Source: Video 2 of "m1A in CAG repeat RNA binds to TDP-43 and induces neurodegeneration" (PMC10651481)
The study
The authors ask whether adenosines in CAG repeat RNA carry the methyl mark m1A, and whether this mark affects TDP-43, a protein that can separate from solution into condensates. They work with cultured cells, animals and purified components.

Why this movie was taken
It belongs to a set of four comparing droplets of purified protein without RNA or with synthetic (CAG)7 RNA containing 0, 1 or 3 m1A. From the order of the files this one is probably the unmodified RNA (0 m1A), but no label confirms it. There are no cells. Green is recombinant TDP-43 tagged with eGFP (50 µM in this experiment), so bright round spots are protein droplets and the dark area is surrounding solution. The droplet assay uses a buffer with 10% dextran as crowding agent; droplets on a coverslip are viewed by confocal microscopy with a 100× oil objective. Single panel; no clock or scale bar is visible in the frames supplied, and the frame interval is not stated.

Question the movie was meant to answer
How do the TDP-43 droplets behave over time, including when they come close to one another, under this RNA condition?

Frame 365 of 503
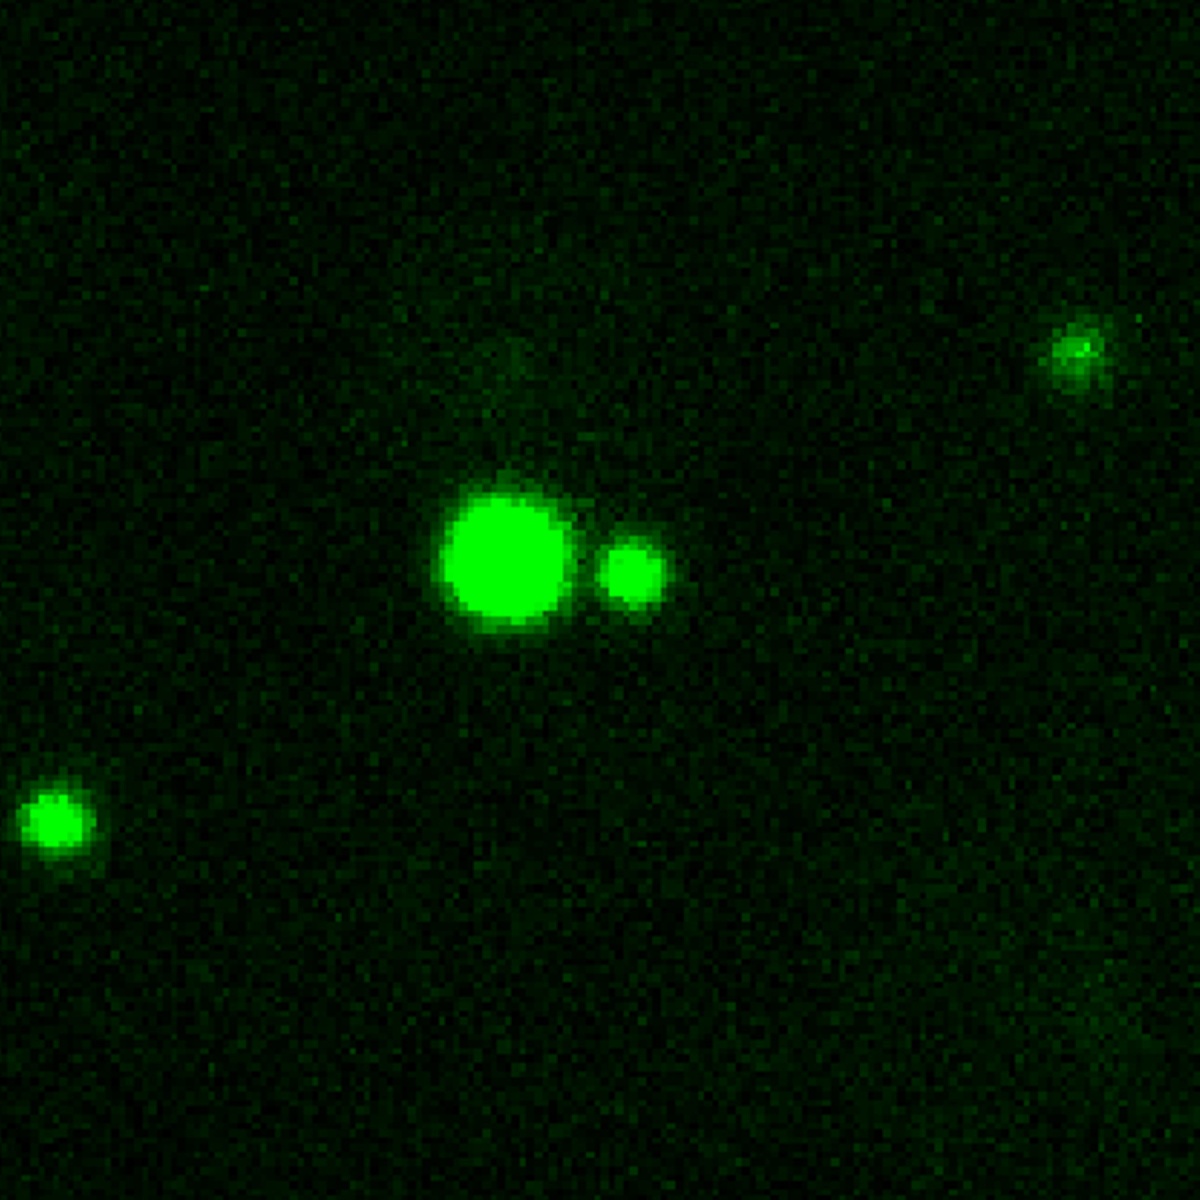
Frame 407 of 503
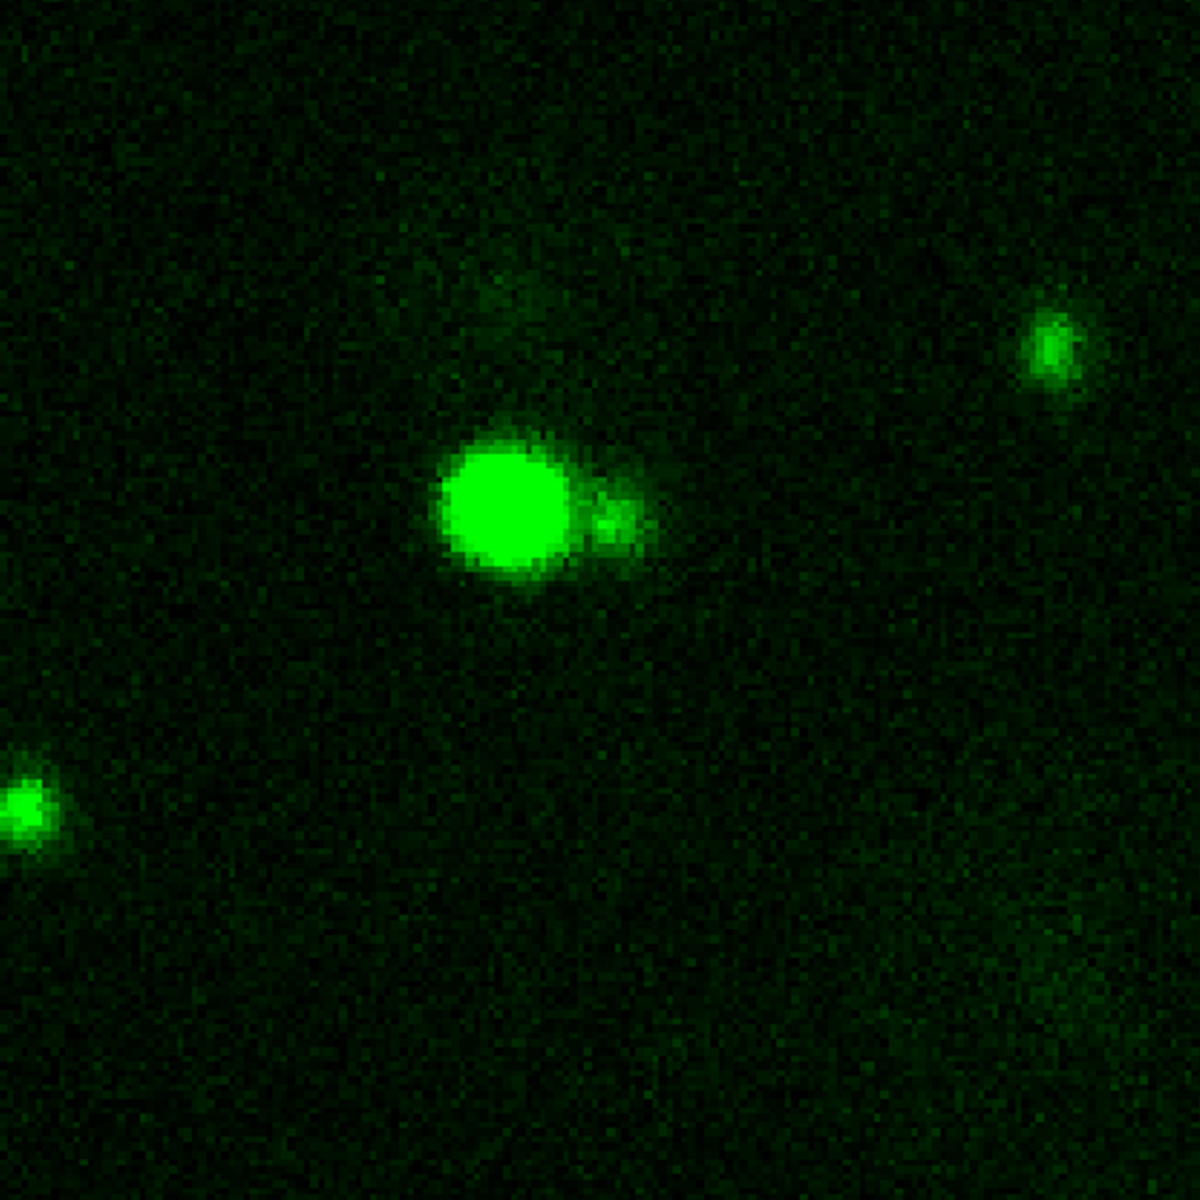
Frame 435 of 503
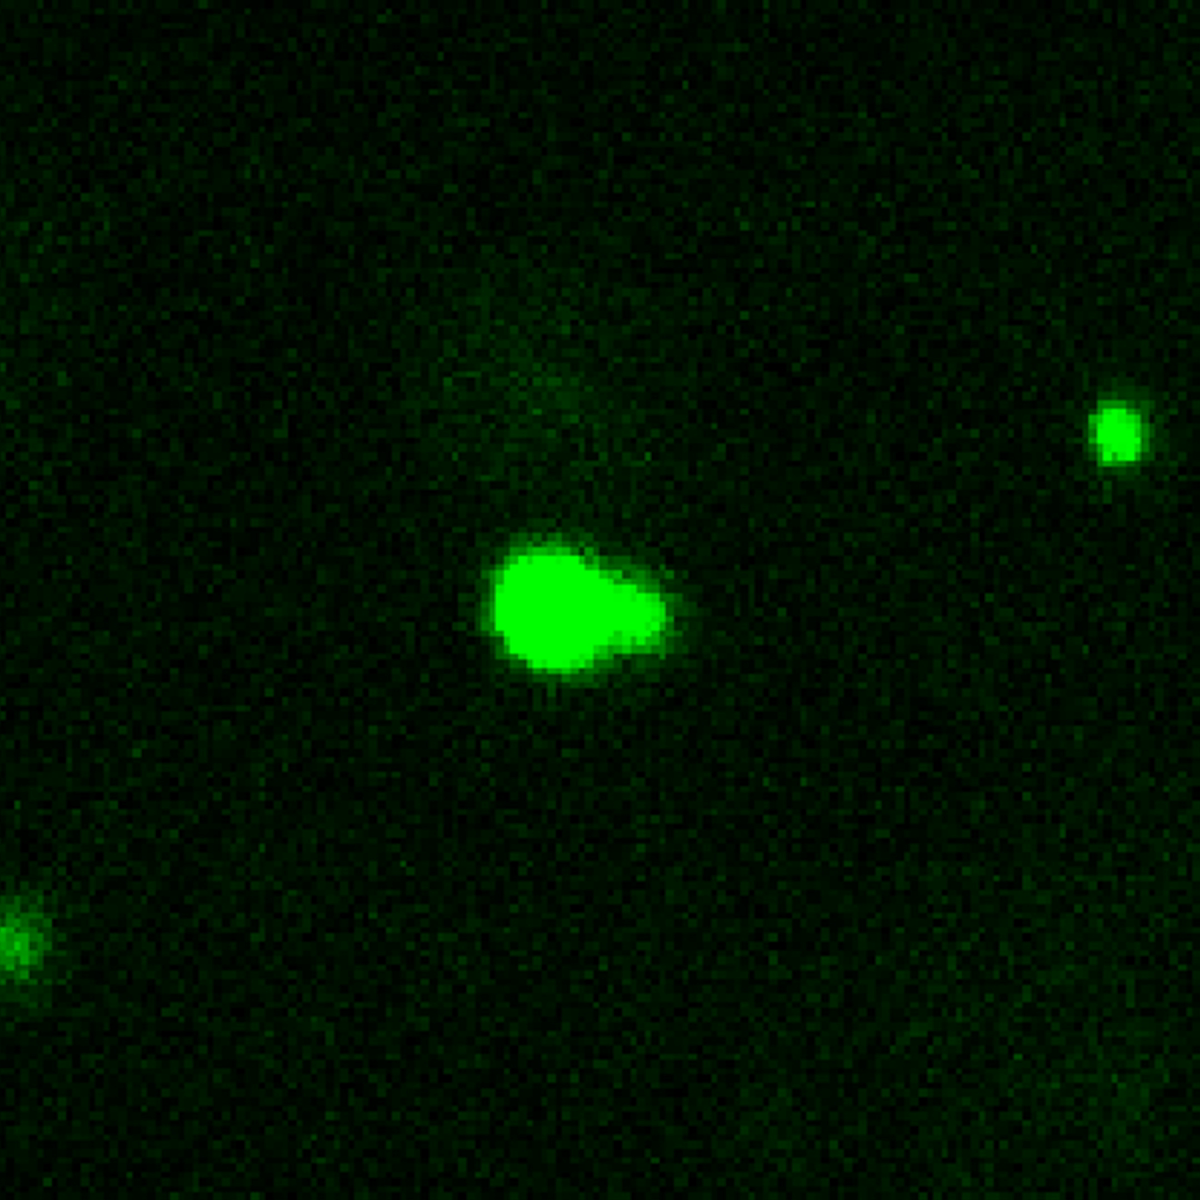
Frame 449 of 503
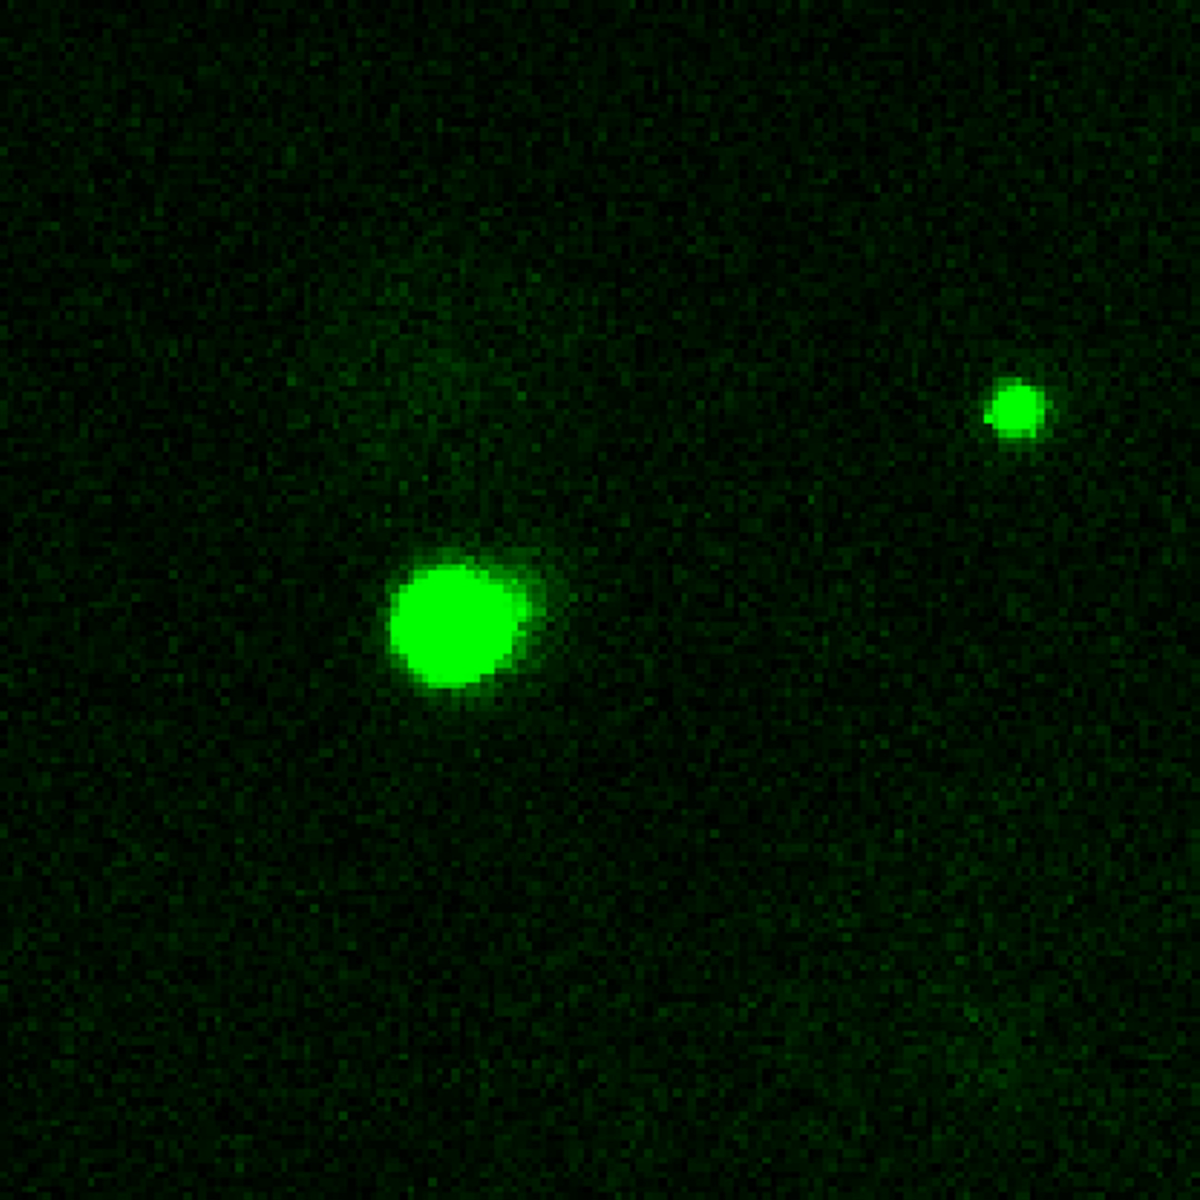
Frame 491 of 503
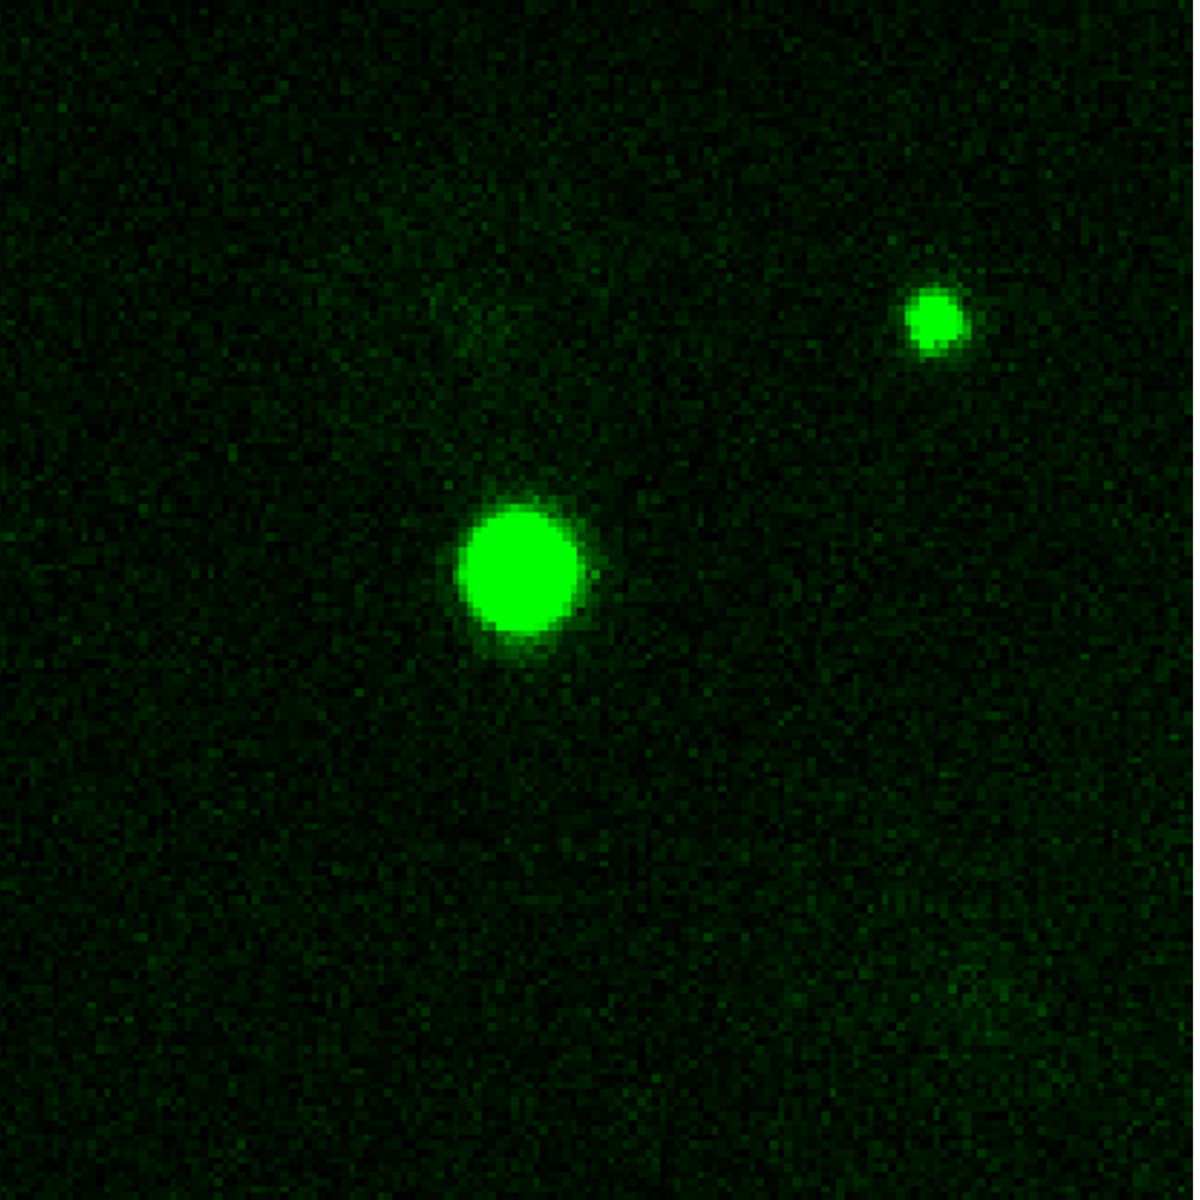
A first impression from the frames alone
The joined body does not relax smoothly: the lobe holds, looks more pinched, drops to a shoulder, then points again in a new direction. Seen: a continuous pear outline at 421. At 435 the lobe is about as long but its shoulders are more pinched. At 449 only a low shoulder remains, on the upper side of the former joint. At 463 a pointed lobe lies on the lower side, and by 477 the outline is nearly round. Established: a simple liquid neck only widens, and the pair shortens steadily along a fixed or slowly turning axis. Inference: the order seen here fits a small droplet that touches, or partly wets, the large one and rolls or slides over its surface before merging or hiding behind it. Contact could then form without immediate coalescence, for example because an RNA-rich or partly aged surface resists mixing. Slow viscous fusion with whole-body rotation, or simple overlap in projection, explains it nearly as well. Only about four recorded images cover the event.

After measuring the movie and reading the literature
Uneven droplet merging, perhaps just single-plane viewing
In one meeting of two TDP-43 droplets, the bump left by the smaller one lengthens and swings sideways before vanishing, but a pair tilting in and out of one focal plane, whether touching or slowly merging, could look the same.

What decides between touching and merging droplets, depth data or a mixing label, is not in this file. The cause of the irregular order is therefore untested, and everything below concerns one event in one movie.

A liquid droplet that merges with another should shorten steadily as its neck widens. Here a small TDP-43 droplet meets a large one and the bump does not fade in that way. It stands 5.0 px above the large droplet's circle, then 6.8, 2.6, 3.6 and finally 0.5 px, pointing right, right, up-right and down-right; isolated droplets score 0.4-1.3 px. All four lobes are real and the sideways swing is robust. The lengthening is smaller with a second measure (+0.5 px), the added pinch is slight, and the late regrowth is within scatter. The event is only four recorded images, each held for 14 frames.

The biological reading is weaker. The display is saturated and shows one plane of droplets that drift in depth. Joined outlines do not prove fusion: the same pair is joined at 301-343 and apart at 357, and the pair in Video 4 joins and separates. An unrelated droplet brightens as the lobe brightens. Two rigid touching spheres at changing tilts fit the four lobe images with rms 16.0-18.2, against 15.9 in calibration, and the model does fail where the droplets are apart. Against this, a flat joined pear with two more free parameters fits better in 3 of 4 lobe images, but then its centre spacing grows before it shrinks, 8.5 to 10.0 px, which steady fusion in one plane would not do. A volume test was inconclusive.

In the other movies, 1 of 3 repeats the pattern: Video 3, with a clearly defocused partner, shrinks, regrows and turns. Video 1 goes from pear to oval in about one image.

I judge that tilt and focus cause the irregular order (about 60%), most likely acting on a slowly fusing pair. A brief rolling contact is not excluded; an RNA-rich or aged surface has no support here.

The paper presents the event as fusion within 2.5 s. By eye, its panels include the pear and shoulder but not the pinched, re-pointed or round images. Supplementary text adds nothing on it. Fusion kinetics and delayed coalescence are already published, so little is new.

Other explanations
These overlap with the geometric account, which concerns the order only. State of the pair: (1) Slow viscous fusion with rotation or tilt of the joined body, about 60%. For: joined-pear fits are better in 3 of 4 lobe images; the outline ends round and stays round in 2 of 2 last images. Against: centre spacing in that fit goes 8.5, 10.0, 7.3, 6.3 px, so it needs tilt as well to explain the lengthening; in-plane rotation would have to be 28-39 degrees in one image, while the free pair's axis changed with SD 6.3 degrees. (2) Contact with delayed coalescence, small droplet rolling, about 20%. For: rigid-contact fit adequate, best at 441. Against: worse fit in the other three; no mixing label. (3) Overlap without contact, about 15%. For: Video 4, and the free-depth fits. Against: nothing reappears at 483-497. (4) Raster-scan distortion as main cause, about 5%: isolated droplets reach eccentricity 0.47 and lobe score 1.3, less than the lobes, but enough to affect the small regrowth. An RNA-rich or aged surface is a possible mechanism for (2) only, about 5%, and is untested; FRAP of (CAG)7 droplets in the paper lies near no RNA.

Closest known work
Nearest: PMC8514506 (opened, passages): condensate fusion time depends on viscoelastic shear relaxation. Same: relaxation of fusing droplets. Differs: other molecules, trap and rheology measurements, no lobe turning. PMC8924231 (opened, passages): simulations in which slow coalescence against maturation gives aspherical bodies; same idea of delayed merging, but arrested rather than ending round. PMC11788481 (opened, passages): simulated condensates resist fusion when stickers exchange slowly; concept only. PMC10651481 (source, opened, passages): the same event, called fusion. PMC7870978 (search opening only, not opened): RNA-induced coexisting phases; nothing here shows two phases. Left as new: only the irregular order in one event, which geometry can explain.

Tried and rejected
First combined fit returned no output; rerun as a check. Volume gain: half-level radius 9.13 and 8.78 px at 483 and 497, against 8.2-8.7 in sharp early images (63-133) but 9.0-9.4 just before the event; focus swamps the expected roughly 6% growth, so inconclusive. Host radius at 455-469 (8.76, 8.39) is smaller than at 483, which would fit late merging, but has the same focus problem. Ellipse fits mostly failed to converge. The first flat model forbade both depth and neck, so its poor fit is no evidence against fusion; it was replaced by the free-size pear, which went partly against the rigid-contact reading. That pear gives implausible sizes in several images (for example R 4.95, r 7.18 at 441), so it too is only a shape description.

